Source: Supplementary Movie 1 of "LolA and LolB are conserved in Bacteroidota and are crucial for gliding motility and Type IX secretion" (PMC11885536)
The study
In E. coli, LolA carries lipoproteins across the periplasm and LolB inserts them in the outer membrane. The authors delete genes for predicted LolA and LolB homologs in the rod-shaped bacterium Flavobacterium johnsoniae, which can glide over surfaces, and test motility, protein secretion, growth, cell shape and the outer membrane.

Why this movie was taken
It lets individual cells be watched on a surface, alongside colony assays on plates. The strains are wild type and lolA1, lolB1 and gldJ mutants; gldJ, which lacks an outer membrane lipoprotein of the gliding machinery, is a reference strain. Cells were grown overnight in motility medium at 25 °C, placed on a 0.7% agar pad of the same medium under a coverslip, and filmed after 5 min. Phase contrast, no fluorescent marker; cells look dark on grey. Clips appear to follow one another, labelled by strain: the first frame is wild type, the last gldJ; the order between is unsure. Scale bar 5 µm. Frame interval not given.

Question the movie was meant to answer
Do cells of each strain move on the agar surface, and how do the strains compare?

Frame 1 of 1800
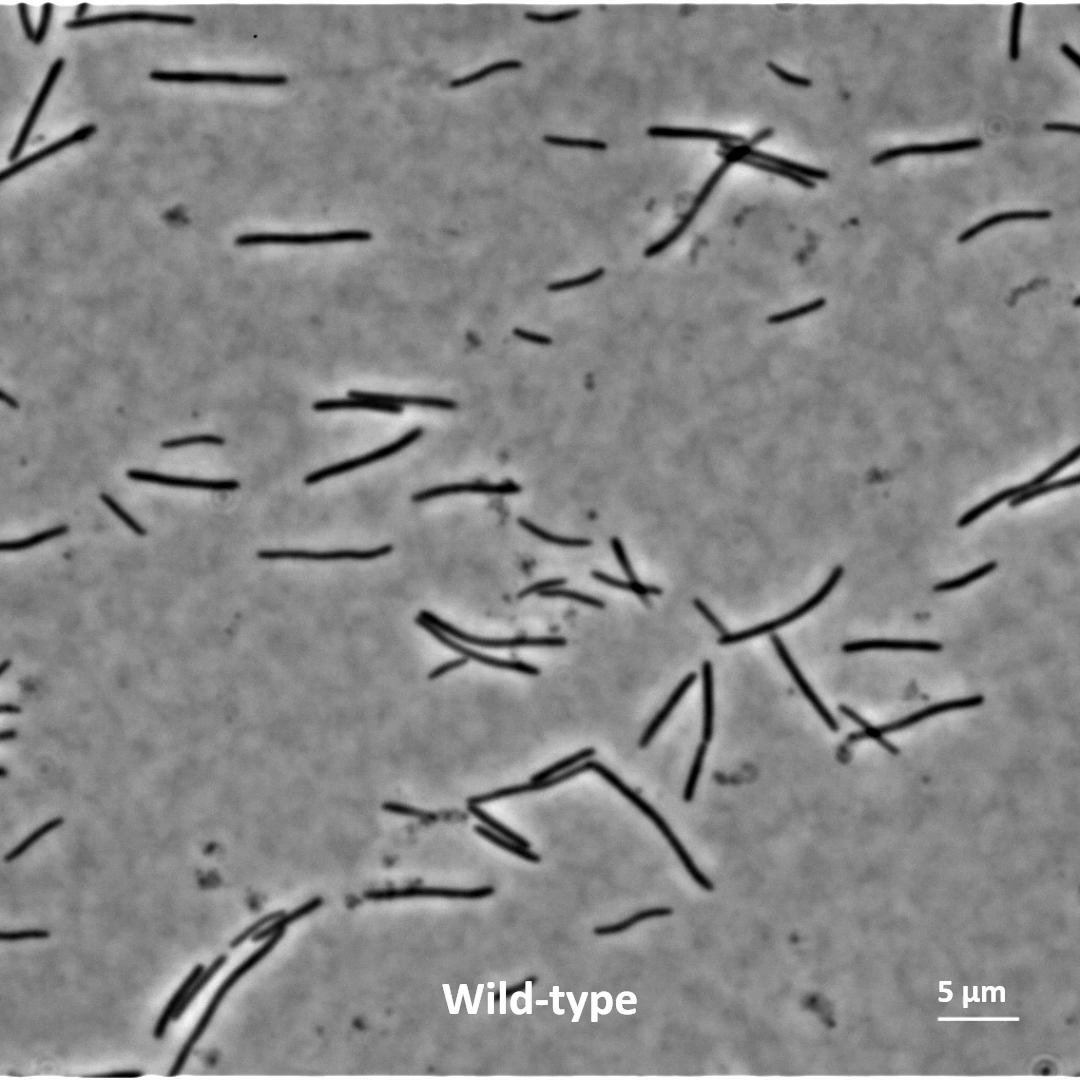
These wild-type Flavobacterium johnsoniae are slender, flexible rods, and they glide without flagella or pili. Other work shows that proton-driven GldL-GldM motors in the inner membrane power both the type IX secretion system and gliding (PMC8986121). That system exports the adhesin SprB to the cell surface, where it travels along a probably helical track. When SprB grips the agar, the cell body is pushed forward. Several parts, including GldJ, are outer membrane lipoproteins, so they need a route across the periplasm. If LolA1 carries them and LolB1 inserts them, losing either could stall gliding; if other homologs can substitute, cells should still move. The gldJ mutant shows what a broken machine looks like.

At this moment the wild-type population is sparse and settled on the pad as intact rods of roughly 2 to 11 µm, some dark and full, others thinner and paler. The range probably mixes newborn cells with ones near division, and some of the longest may be two cells still joined end to end. Many lie alone, while others touch, cross or lie side by side, so encounters between cells are likely if they glide. Gentle bends fit a flexible envelope. One frame cannot show movement; displacement along the cells' long axes in later frames would.

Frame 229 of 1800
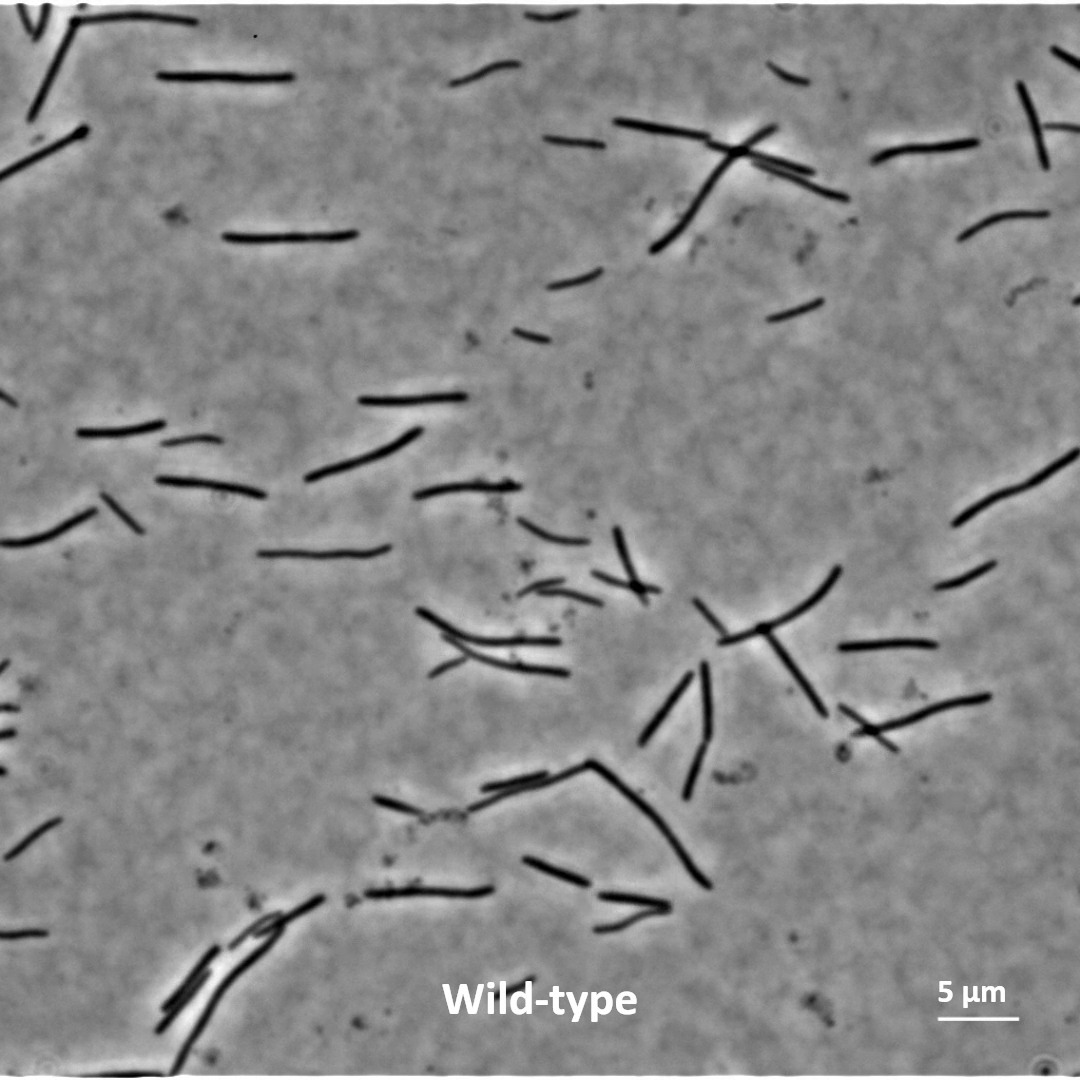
The wild-type gliding machinery is working: cells move along their long axes, each on its own course. Two overlapping rods slide apart, and one travels about 15 µm, passing over or against a small stationary cell, while its former partner stays near its starting place. Lower down, a side-by-side pair first moves off together, then separates as one cell runs ahead. Pad drift or fluid flow cannot explain this, because neighbours move in different directions or not at all.

Some rods shuttle a few micrometres back and forth without turning around, so either pole can lead. In the known model, this could reflect a change in which moving SprB adhesins grip the agar. One rod near the edge also swings while advancing, perhaps by pivoting around a local attachment.

Many cells, including most short, thin ones, barely move. They may be weakly engaged, stuck or inactive, so movement is uneven even in wild type. Without the frame interval, speed cannot be given.

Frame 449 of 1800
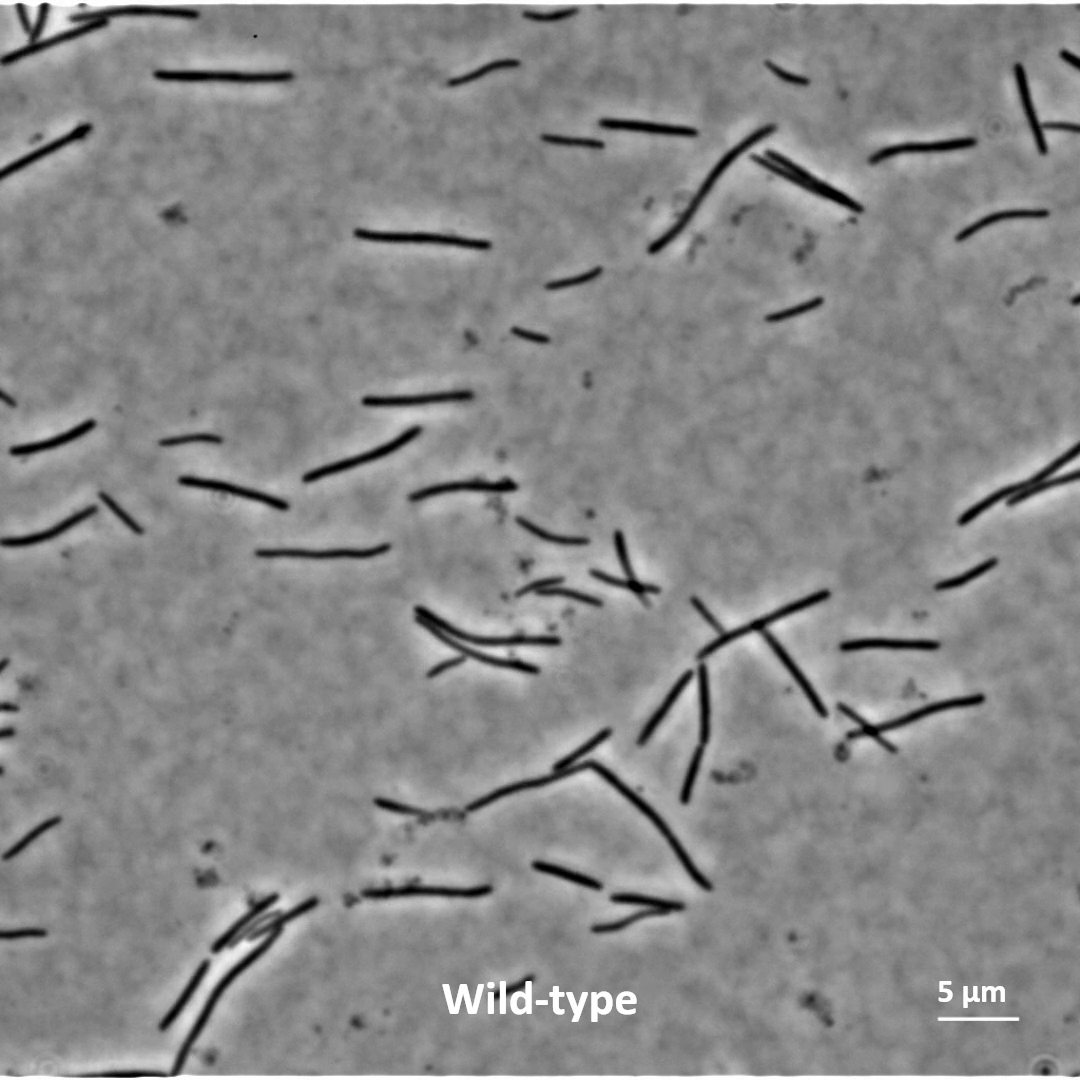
Gliding continues unevenly in the wild type, and individual cells switch between running, reversing and pausing. One isolated rod first backs up by under 1 µm, then runs steadily in the opposite direction to end about 8 µm from its start, so its propulsion needs no contact with other cells. Another advances about 4 µm and then stalls, while two nearby rods shuttle over a micrometre or two. The pauses and reversals probably reflect which SprB adhesins hold the agar and how their pulls balance.

Contacts redirect cells without stopping them. One rod clears the long cell it was crossing and aligns with a neighbour; another, which met a long rod at a steep angle of about 65°, bends, swings parallel to it and then slides off. A short cell shuttles about 1 µm along a longer one, then runs some 5 µm along it and past its bend. Flexible bodies pivoting around an anchored end could explain this.

Most thin, pale rods still stay put, including one almost 10 µm long, so the wild-type benchmark is a mixed population and length alone does not decide which cells run.

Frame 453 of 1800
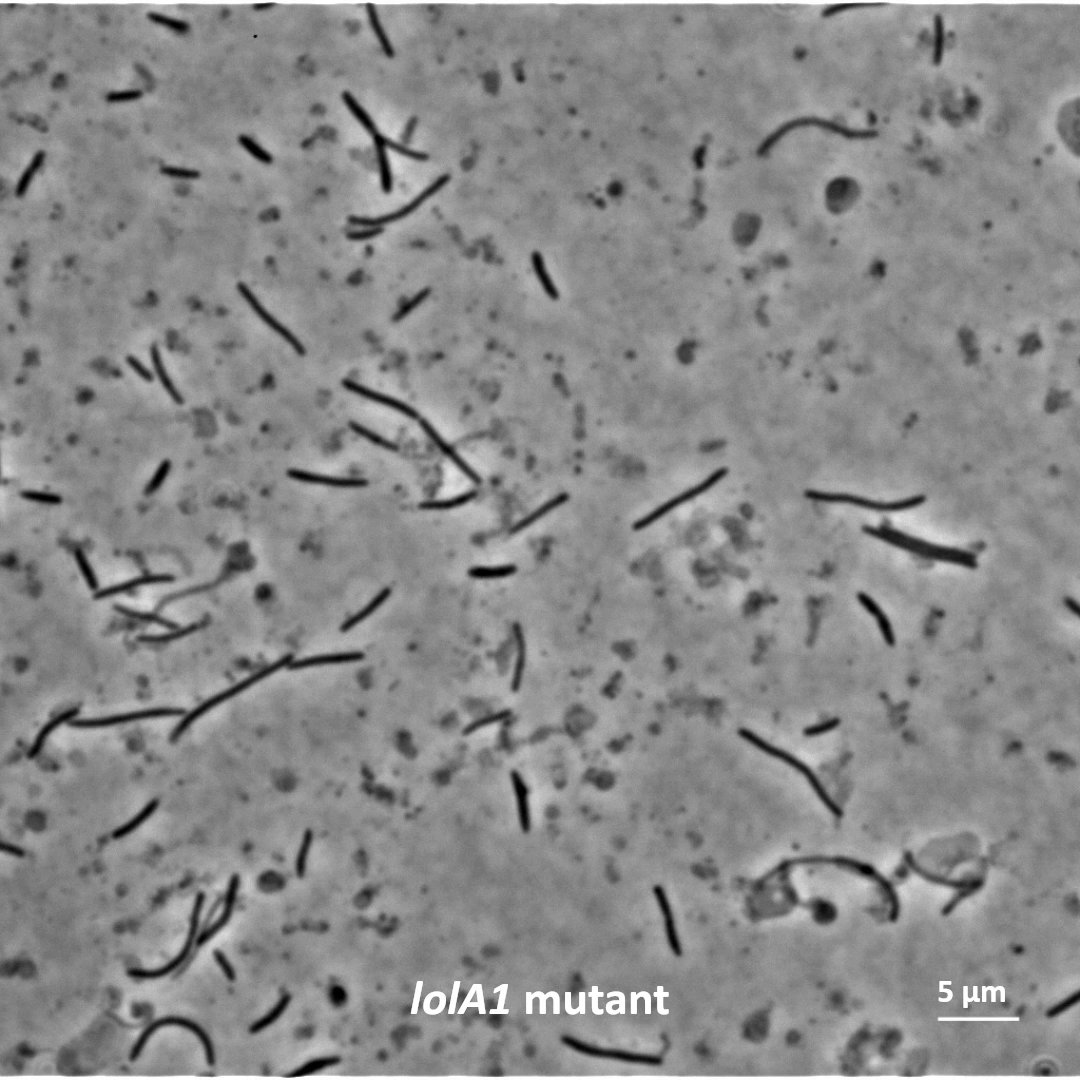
The subject is now a separate lolA1 population, so the differences from the last frame are between strains, not changes in the same cells. Without LolA1, many cells still form intact, dark rods, but the population looks stressed. Lengths range from about 2 µm to nearly 10 µm, with many rods of only 2 to 4 µm; some rods bend strongly, and pale, irregular or rounded bodies lie among them, covering about five times the area they cover in the wild-type field. A few are attached to cells: one arched rod meets a pale swollen body at one end, and a faint filament ends in a bulb.

These probably include lysed cells, blebs or shed envelope. If LolA1 delivers lipoproteins that stabilise the outer membrane, its loss could weaken the envelope; material carried over from the overnight culture could also contribute, and phase contrast cannot identify it.

The clip has so far given only a single image, held over its first frames, so it cannot yet show whether these cells glide.

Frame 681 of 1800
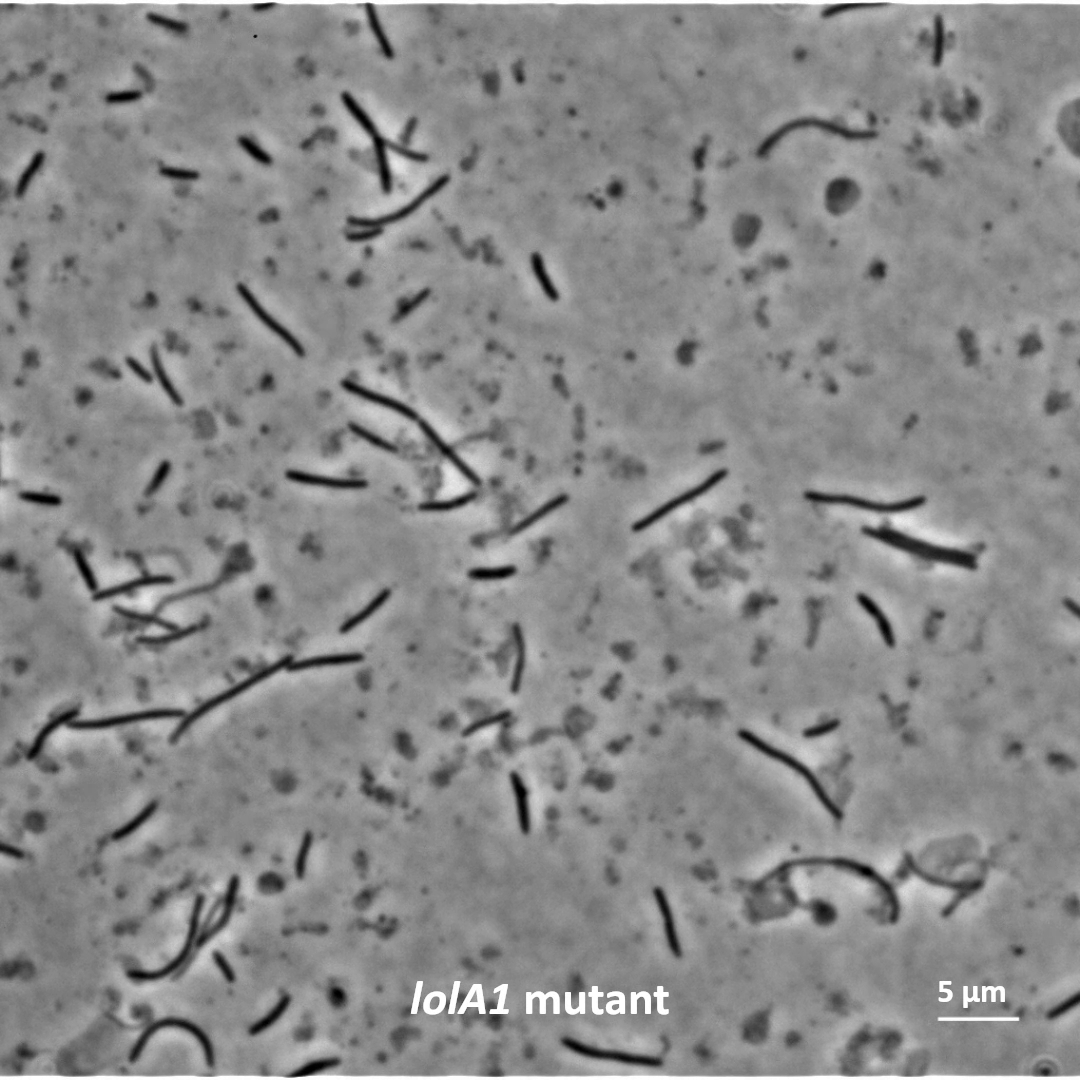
The lolA1 cells are not gliding: intact, dark rods keep the same positions and orientations throughout, without even the short back-and-forth shuttling seen in wild type. Over a similar number of frames, wild-type cells travelled up to about 15 µm, so if the clips share a frame interval, pausing alone is an unlikely explanation for a whole field standing still. Isolated rods are as still as touching ones, so crowding or entanglement cannot be the general cause.

Losing LolA1 probably leaves gliding lipoproteins such as GldJ short in the outer membrane, so the machinery cannot assemble or SprB is not exported or propelled. Other LolA homologs evidently do not restore gliding here. Poor energisation or abnormal adhesion in stressed cells could also stop movement, and phase contrast cannot separate these.

The pale bodies and bulb-ended filament also persist unchanged, with no new lysis or blebbing visible, so this damage mostly predates the clip.

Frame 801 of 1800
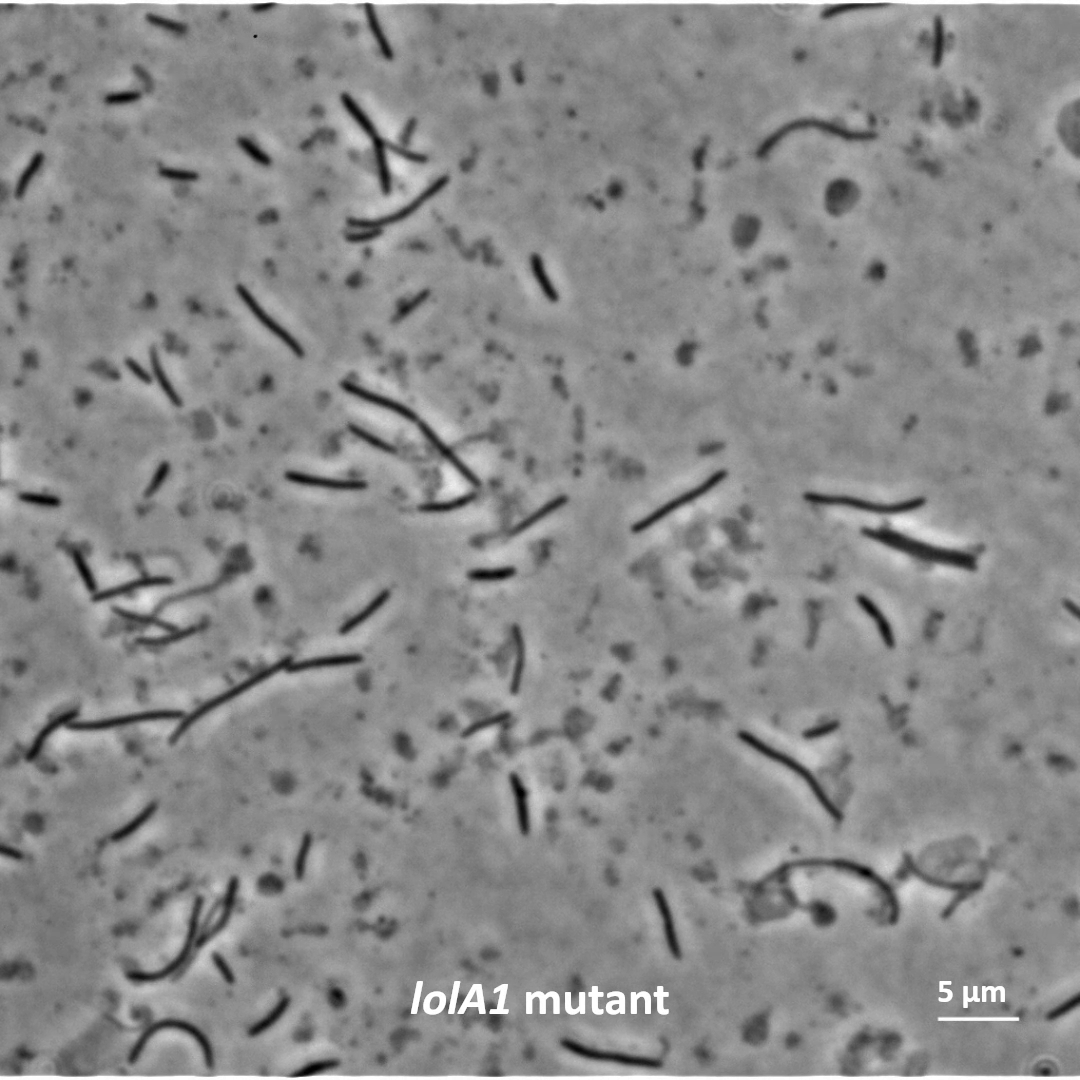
The lolA1 cells still do not glide. Every rod I can follow, whether alone, crossing another or in the end-to-end row, keeps its place, angle and bend through another 120 frames, which makes a long pause shared by the whole field still less likely.

The cells also do not pivot or swing about one end, as some wild-type cells did. If a few SprB adhesins were still being driven and gripping the agar, occasional twitches or swings might be expected, so propulsion is probably lost rather than just poorly coordinated. The rods do not drift or jiggle either, so they are held against the pad and are not simply floating free of it. That hold could be passive, under the coverslip, and does not show that SprB is on the surface.

The pale bodies and bulb-ended filament are unchanged, and no cell visibly grows, divides or lyses, so this stretch says nothing new about envelope damage.

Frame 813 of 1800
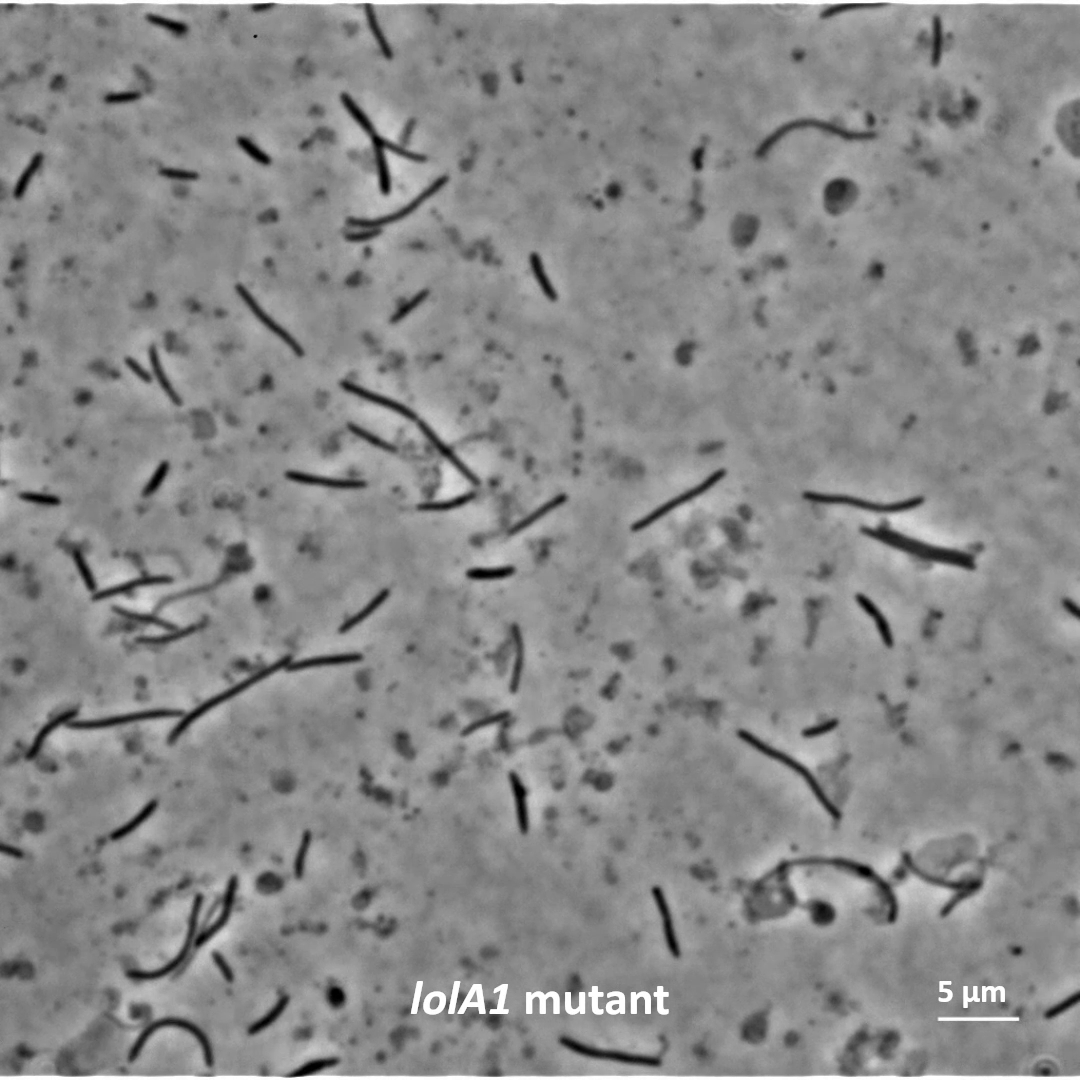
The lolA1 cells remain stationary: over these 12 frames every rod I can follow keeps its place, angle and curvature, including the isolated cells, the crossed cells and the end-to-end row. An interval this short adds little on its own, since wild-type cells also pause, but it continues the unbroken stillness of the whole clip and fits a gliding machine that is missing or not driven, rather than one that is idling.

Some rounded bodies and cell edges look slightly darker or sharper, but this happens across the field without any change in outline, so it fits a small focus shift rather than swelling, lysis or new blebbing. The images still cannot say which step fails, whether lipoprotein delivery, SprB export or motor function.

